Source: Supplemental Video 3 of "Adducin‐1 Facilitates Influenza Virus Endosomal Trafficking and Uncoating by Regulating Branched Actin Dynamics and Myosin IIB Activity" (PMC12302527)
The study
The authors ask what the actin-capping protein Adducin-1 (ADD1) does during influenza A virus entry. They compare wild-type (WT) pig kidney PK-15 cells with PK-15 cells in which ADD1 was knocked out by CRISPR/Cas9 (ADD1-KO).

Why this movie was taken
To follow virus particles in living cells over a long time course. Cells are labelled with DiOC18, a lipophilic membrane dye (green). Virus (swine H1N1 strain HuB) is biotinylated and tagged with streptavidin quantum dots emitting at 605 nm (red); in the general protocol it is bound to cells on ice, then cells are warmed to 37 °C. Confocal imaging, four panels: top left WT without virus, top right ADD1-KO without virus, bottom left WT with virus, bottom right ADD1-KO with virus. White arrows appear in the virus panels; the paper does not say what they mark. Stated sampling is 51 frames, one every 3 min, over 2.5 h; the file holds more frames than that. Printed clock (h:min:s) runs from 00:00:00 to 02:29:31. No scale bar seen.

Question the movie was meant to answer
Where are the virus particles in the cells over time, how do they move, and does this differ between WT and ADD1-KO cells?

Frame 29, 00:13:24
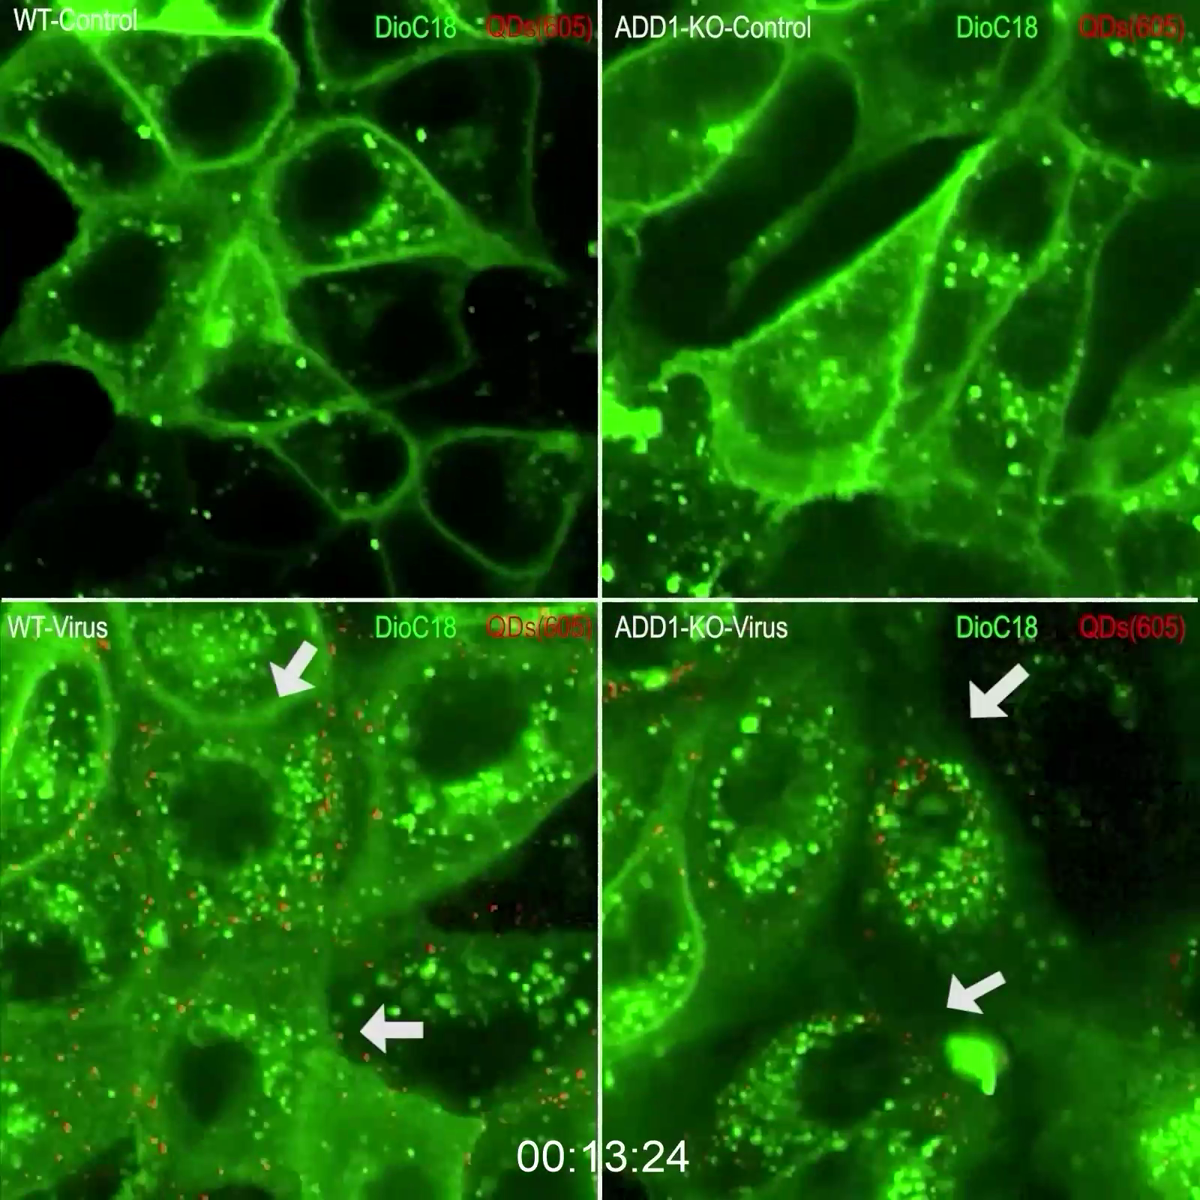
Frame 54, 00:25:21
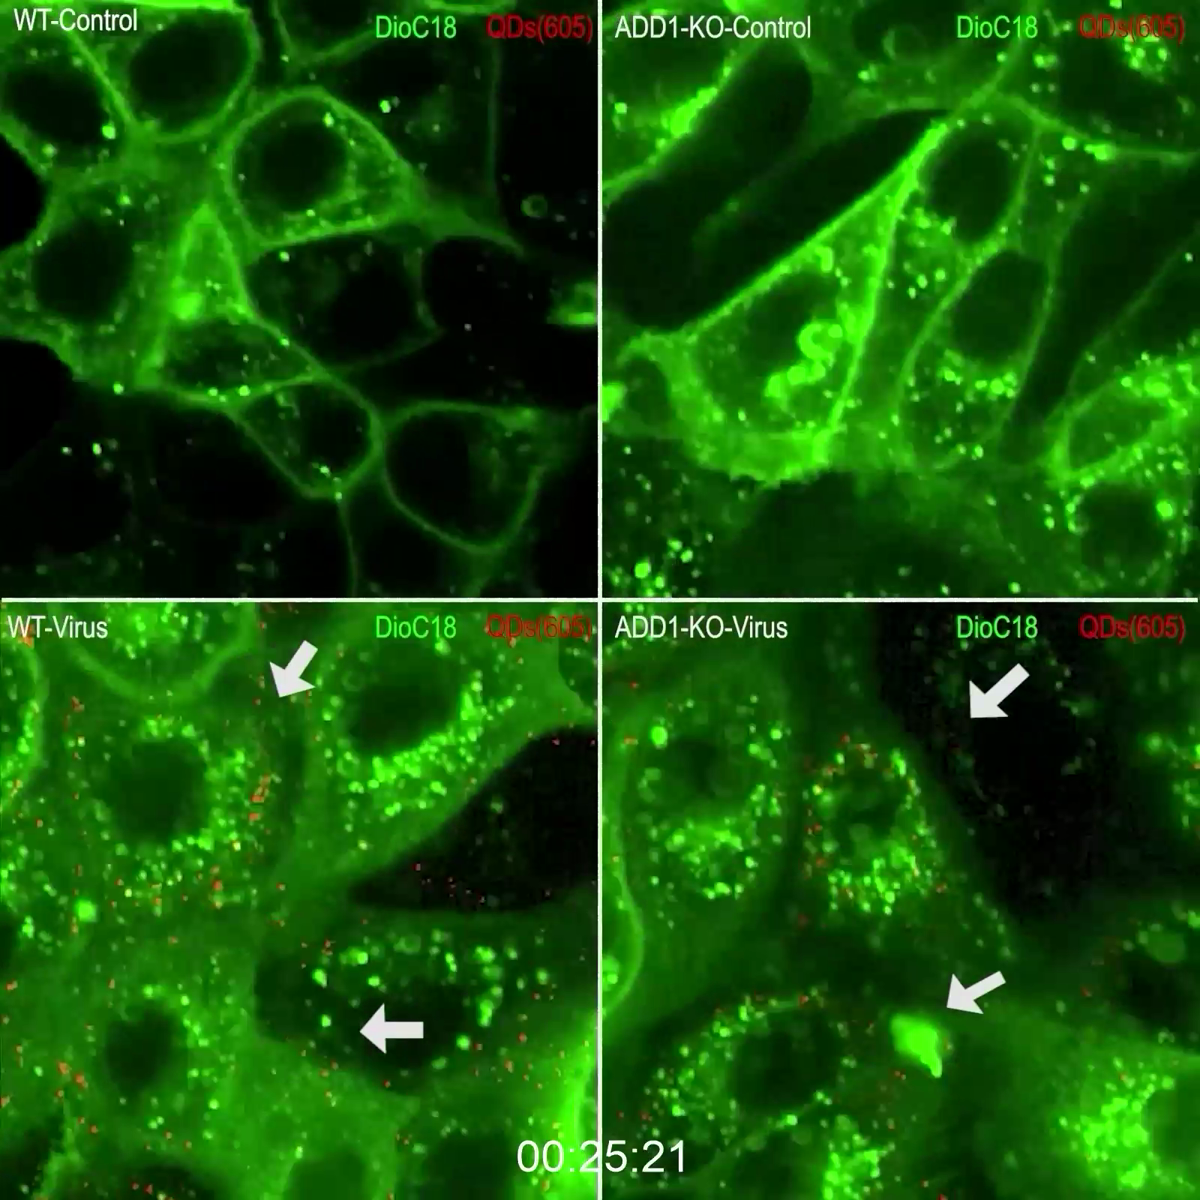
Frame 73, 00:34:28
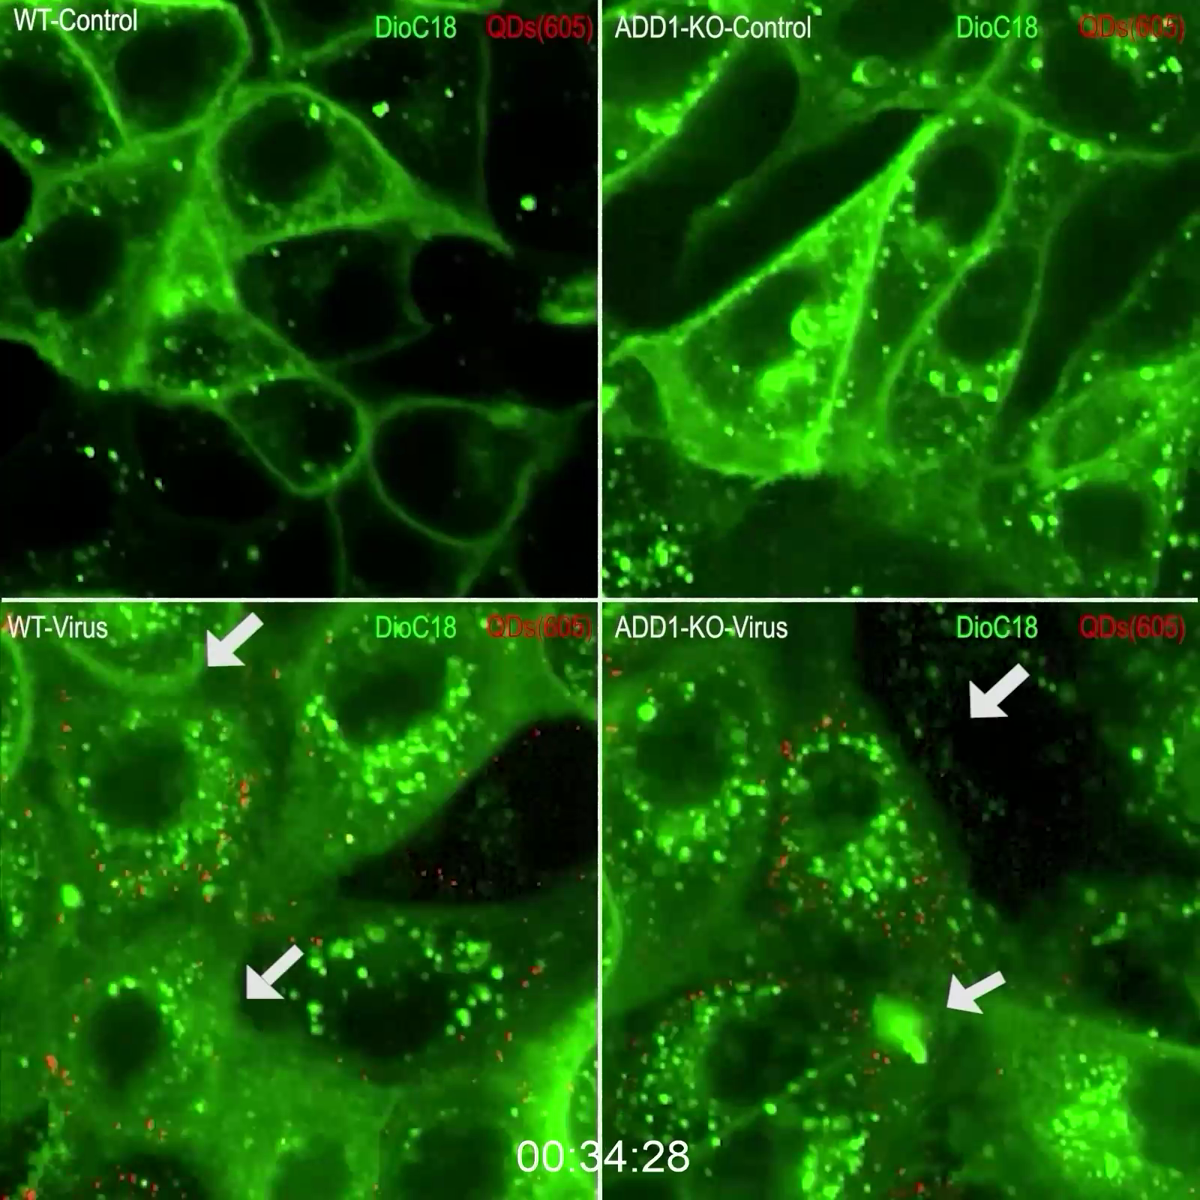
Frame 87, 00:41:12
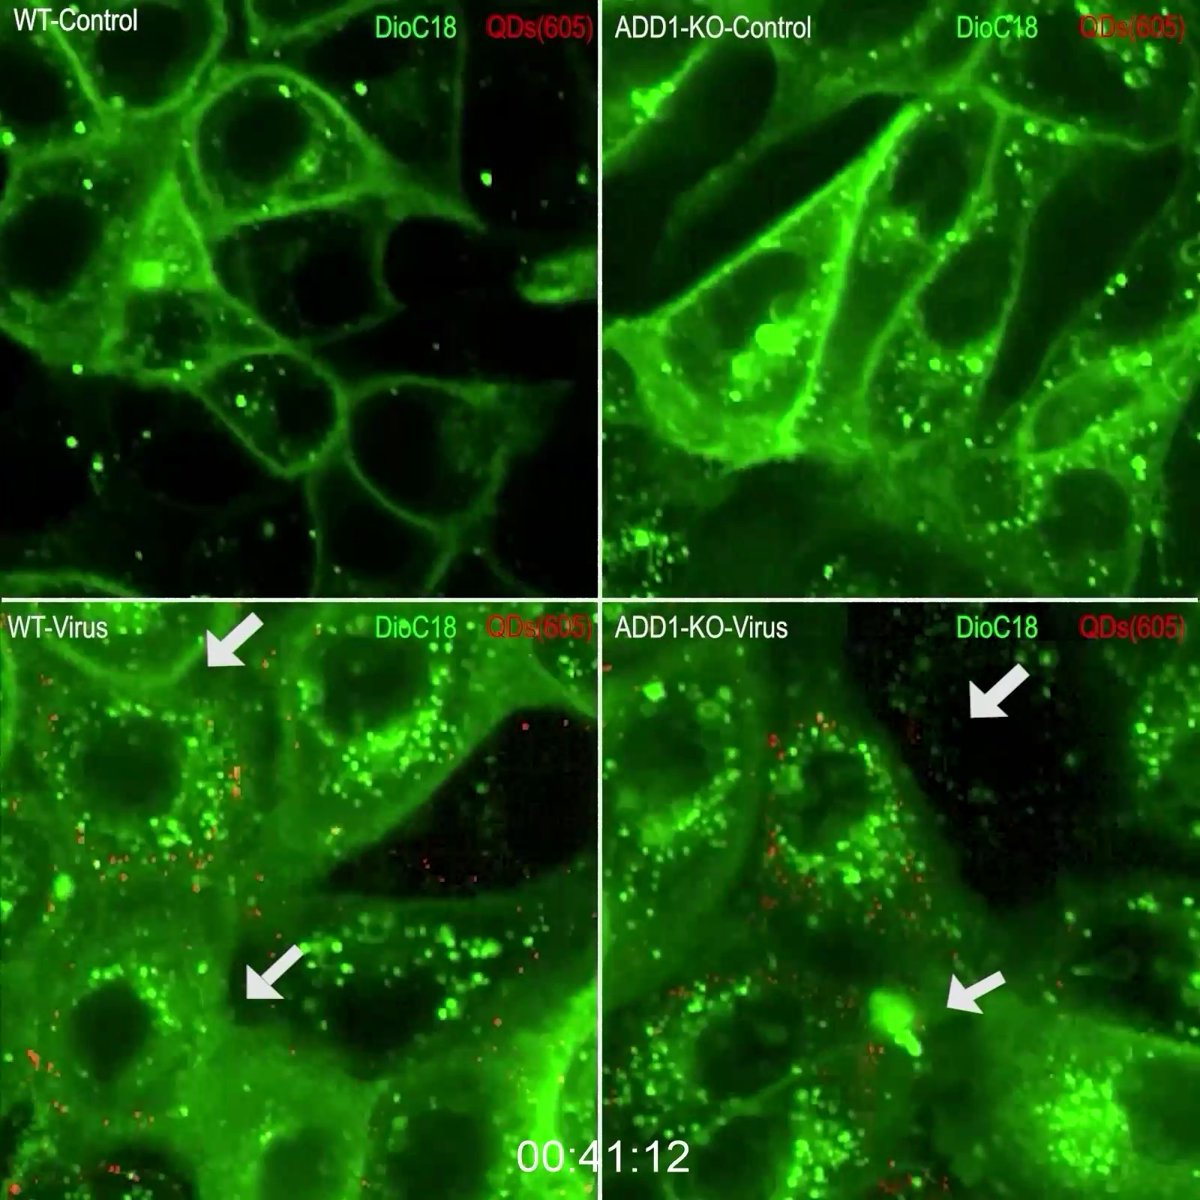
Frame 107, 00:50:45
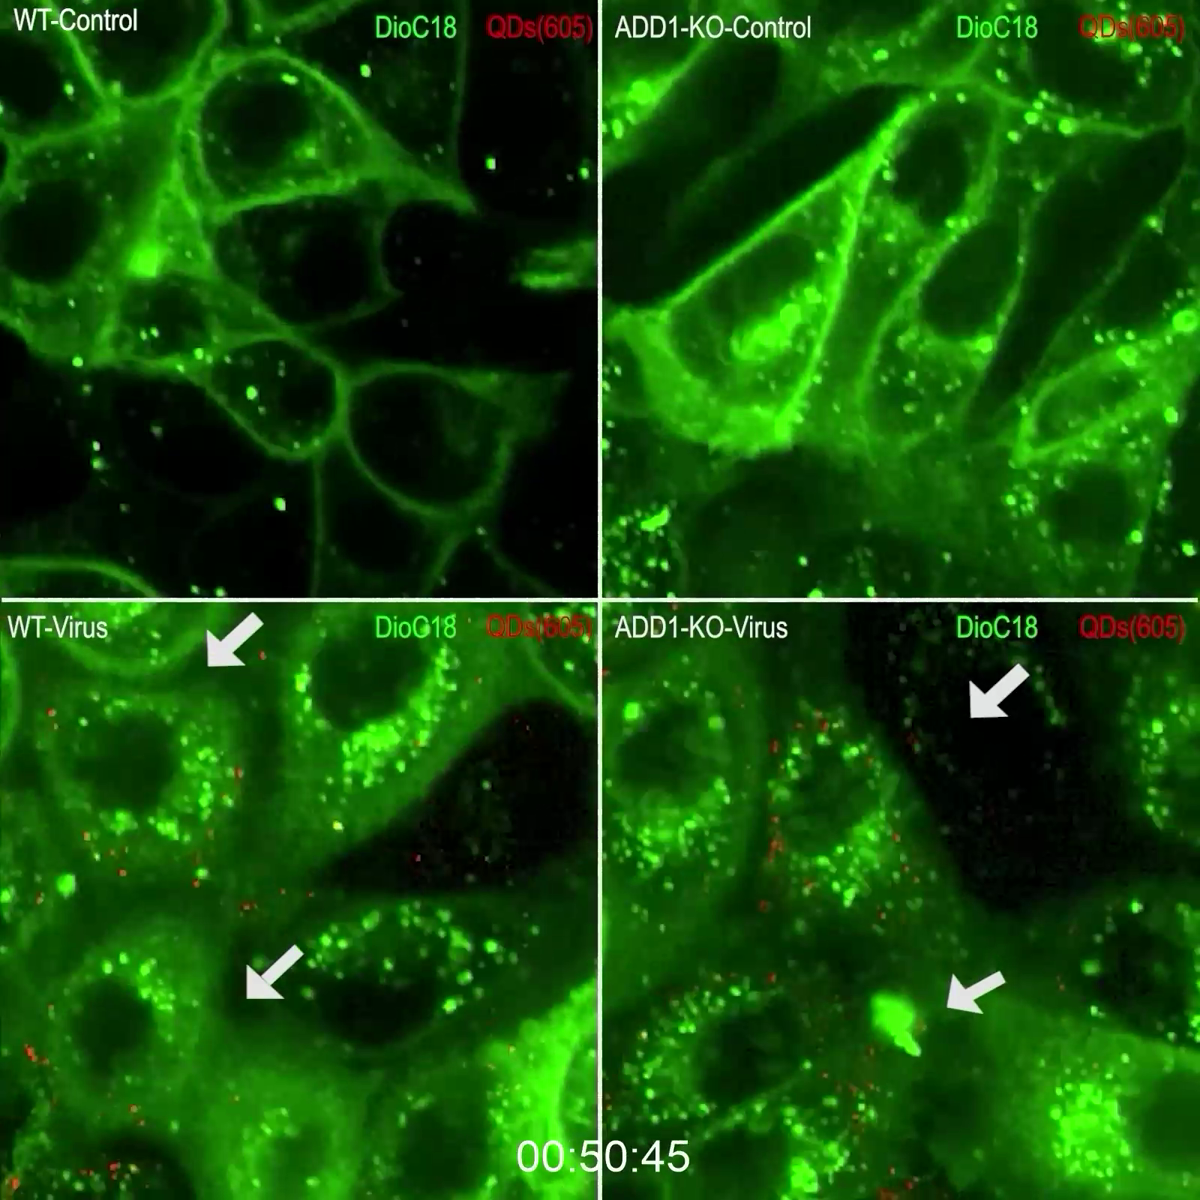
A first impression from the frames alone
A single large, looping membrane body assembles next to the nucleus and ends up inside a dark pocket. Seen: a granular, faintly curved patch (about 13-21 min) becomes a strongly stained coil with a separate arc by 25 min. It turns into a ring, opens into loops (44-50 min), then a compact body from about 55 min that lasts to the end. In the middle of the movie a dark area surrounds much of it, with a thin curved strand still beside it near 73 min, and the clear nuclear outline shrinks to a crescent. Inference: possible explanations are tubular recycling endosomes collapsing at the microtubule-organising centre, a deep plasma-membrane or nuclear-envelope infolding, or an engulfed fragment held in a vacuole. The loops and the pocket are hard to explain by ordinary clustering of round endosomes. There is no virus in this panel, so infection does not cause it. A link to ADD1 loss rests on one cell.

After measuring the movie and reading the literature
Dye-stained membrane coil packs down beside the nucleus
In one uninfected ADD1-knockout cell, a bright looped membrane structure beside the nucleus packs into one compact lump over about half an hour and then enlarges; a bright patch was already there at the start, and the lump is not shown to lie in a pocket.

What is missing comes first. The finding rests on 1 cell in 1 movie, in one optical plane, with no organelle marker; no z-stack, marker or WT/KO frequency test can be run on these data. Cause and identity are untested.

The first reader saw a membrane body assemble beside the nucleus of an uninfected ADD1-KO cell, pass through coils and rings, and end in a dark pocket. The middle of that account holds. The movie has about 48 distinct images behind 313 frames. In registered crops, an S-shaped coil with C-shaped arcs at 25-34 min, ring-like at 31 min, keeps loose loops until about 50 min and is compact by 54-57 min. Its area hardly changes during packing (2061-2377, then 2229 px), rises to 3777 px at 85 min and later falls. Brightness is clipped, so this is not mass.

The beginning is uncertain. The first image already shows a saturated crescent under the nucleus. Nucleus and crescent then fade and return together: nucleus/cytoplasm 0.63, 0.89 at 9 min, 0.40 at 25 min; saturated pixels 868, about 80, 1186. A sliding optical section would give this. Against it, a neighbouring nucleus kept its contrast and mean core brightness stayed nearly flat, so true dispersal and reassembly remains possible.

The pocket is not supported. The body lies outside the nucleus in all 12 contour maps. Dark pixels fill 13-36% of the surrounding ring at 54-89 min, peak at 58% at 104 min and end at 17%; they are the nucleus and thin cytoplasm.

I infer the juxtanuclear endosome/Golgi centre filled with internalised dye, at about 55%. Juxtanuclear clusters are seen in WT and KO cells, RAB7 clusters there in both genotypes, and WT RAB5 endosomes include rings. But 0 of 4 enlarged comparison areas shows a smooth coil, and gathering of granules with time is seen by eye in only 2 of 4. A collapsing vacuole or an engulfed or overlying fragment remains possible.

The source paper uses the movie only for virus position; Figures 3 and 4, the two opened, do not show the body. It reports impaired transferrin recycling in uninfected KO cells, which makes a link conceivable but does not test it. The nearest opened paper, PMC4637876, shows loops of internalised lipid in another system; what is left as new is one coil-to-lump sequence. I score it low, with no evidence for an ADD1 link.

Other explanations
(1) Large macropinosome or vacuole collapsing, its wall seen as arcs (about 18%). For: ring round a darker centre at 31 min, arc at 41-44 min. Against: arcs much thicker than the plasma-membrane line; no closed lumen followed from image to image.
(2) Engulfed fragment or dye aggregate in or on the cell (about 17%). For: clipped brightness, compact end state; a bright aggregate lies at the panel's left edge at the start and a persistent lump sits in the KO-virus panel. Against: juxtanuclear at frame 1, flexible loops, moves with the cell, no entry seen. One plane cannot exclude a lump above the cell.
(3) Plasma-membrane or nuclear-envelope infolding (about 6%). For: at 25-31 min the upper arm comes close to the bright right border. Against: no lasting stalk; nuclear outline not bright.
(4) ADD1-loss-specific recycling-tubule collapse (about 4% as the specific cause). For: the paper reports impaired transferrin recycling in KO cells. Against: 1 cell; 0 of 2 enlarged KO-virus areas show it; no WT/KO frequency test possible.

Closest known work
Nearest opened: PMC4637876 (passages). Same: internalised lipid in a mammalian cell line (NIH3T3) travels towards the nucleus in aggregations; large domains and loop-like structures. Differs: cationic liposomes, over hours, loops come before spreading tubules, not compaction. Left as new: only the coil-to-compact sequence in one dye-stained PK-15 cell.
PMC12302527 (source, opened): same cells; KO transferrin-recycling defect and RAB5 changes; no such body described.
PMC5681288 (opened passages; abstract): lipid probe reaches the endocytic recycling compartment after brief incubation; no coil in what I read.
PMC2664925 (opened passages): recycling compartment as a cholesterol store; no matching movie found.
PMC4023042 (opened passages): DiI can aggregate; fixed neurons, so only weak support for rival 2.
PMC11853475 (not opened; search excerpt): recycling compartment gathers at the centrosome within the Golgi ribbon or under the nucleus.
From memory only: long-chain carbocyanine dyes reach late endosomes; searches did not find the primary papers.

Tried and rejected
Body size at 1.8 x cytoplasm failed because it lay above the 255 clip; fixed thresholds and saturated-pixel counts replaced it. At 215 the body joins the bright cell edge in many images up to 50 min, so those areas were not used. Nuclear area: at 0.72 x cytoplasm it merged with darkness outside the cell, and the enclosed-region version returned nothing after 50 min, so no shrinkage is claimed. Whole-field focus loss as sole cause: tested on a neighbour and came out against. Mean core brightness is nearly flat and does not show assembly or loss. Searches on adducin, engulfment rings and WASH/Arp2/3 endosome collapse gave no direct match. Not run: blind count of such bodies in WT and KO cells (too few cells, one movie), drift-corrected measurement of the comparison cells, remaining figures.

